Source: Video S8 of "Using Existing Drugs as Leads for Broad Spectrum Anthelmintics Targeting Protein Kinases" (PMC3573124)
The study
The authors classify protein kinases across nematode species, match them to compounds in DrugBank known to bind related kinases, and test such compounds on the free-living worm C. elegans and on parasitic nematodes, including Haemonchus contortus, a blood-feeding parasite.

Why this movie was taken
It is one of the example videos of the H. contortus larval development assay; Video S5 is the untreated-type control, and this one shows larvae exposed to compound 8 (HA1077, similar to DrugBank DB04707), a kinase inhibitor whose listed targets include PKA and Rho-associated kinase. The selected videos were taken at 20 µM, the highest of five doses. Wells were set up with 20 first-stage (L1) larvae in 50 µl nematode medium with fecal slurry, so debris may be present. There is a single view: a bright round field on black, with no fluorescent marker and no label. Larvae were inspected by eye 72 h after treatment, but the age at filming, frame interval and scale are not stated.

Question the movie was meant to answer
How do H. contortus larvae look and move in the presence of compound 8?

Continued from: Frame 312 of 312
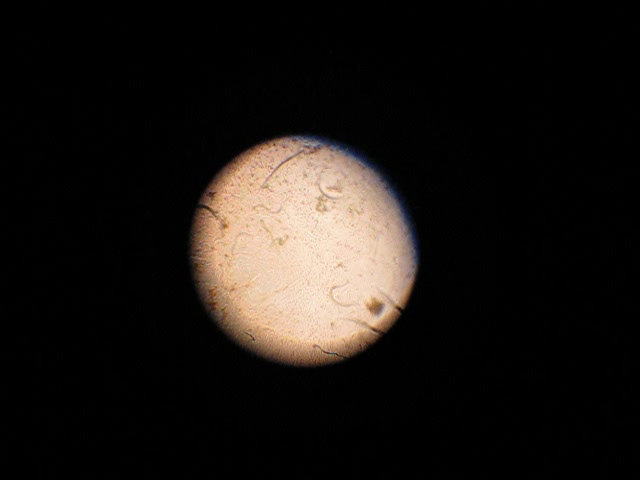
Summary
*Haemonchus* larvae swim by contracting opposing body-wall muscles against a pressurised body and flexible cuticle. Under compound 8, at least seven larvae kept doing this to the end of the movie. Bends deepened by frame 4, released by frame 9 and reversed by frame 17. Repeated strokes appeared by frame 53, and travelling waves by frame 110 and again near frame 297. Full cycles usually took about 15–32 frames, varying between larvae and within one larva: the one beside the clump went from 17–19 to about 16, while the smaller rim larva went from about 28–30 to 17. The larva near the debris speck crossed to the clump by frame 80, withdrew and coiled by 110, began releasing late in 110–149, and returned to the clump by 266. The pale larvae separated by frame 149 and later curled and reopened. Comparing frames 1 and 312, the two larvae near the clump also shifted toward the rim and partly left view, while the smaller rim larva moved inward. "Flexing in place" was therefore true only over short stretches. One dark rim larva kept its posture throughout. The dark body entering from the rim beside the pale larvae only crept by a few hundredths of a larval length, so it may be debris or a nearly immobile larva. The thin hooked and kinked marks below are dirt in the optics, because they lie in the same places in the control movie.

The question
The movie answers the question partly. It clearly shows how exposed larvae look and move: several are slender, with intact outlines, and they bend both ways, coil reversibly, propagate waves and sometimes travel. Frames 1–17 show bending and reversal, 53–110 repeated strokes and travel, 110–188 coiling and release, and 293–312 a full stroke cycle. Compound 8 has not paralysed all larvae at the dose used. Beside the control, Video S5, there is no sign of slowing: the control larvae measured took roughly 30–70 frames between similar postures, and the compound 8 field changed about 2.7 times more from one frame to the next. That holds only if both movies were filmed at the same rate, and the larvae in view differ in number. The movies made with compounds 5 and 6 (S6 and S7) show almost no movement by the same measure. Whether compound 8 arrests development or kills some larvae cannot be judged, because scale, age and stage are unknown and the still larva has no explanation.

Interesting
First, activity is uneven: the dark rim larva keeps its posture while its neighbour folds and unfolds. It may be dead, resting or unusually drug-sensitive. I am confident it is still, but not why; the control also holds a larva that barely changes for long stretches. In *C. elegans*, PKA signalling stabilises the active state [PMC3699835], so a PKA inhibitor might be expected to lengthen rest, but that is a guess here. Touch tests, viability dye, washout and matched controls would separate these.

Second, one larva coiled for roughly 70–80 frames, then recovered and travelled. This could be normal rest, a turn or transient excess contraction on one side. Control larvae in S5 also coil tightly, so a drug cause is unnecessary. Coil frequency and duration across doses and controls, then muscle calcium imaging in *C. elegans* given the compound, would test it.

Third, the roaming larva returned to the debris clump and stayed with one end there. It might be attracted to bacteria, feeding or merely caught. The contact is fairly certain, the motive very uncertain. Tracking many larvae around sterile and bacteria-coated particles, with fluorescent bacteria to reveal ingestion, would distinguish them.

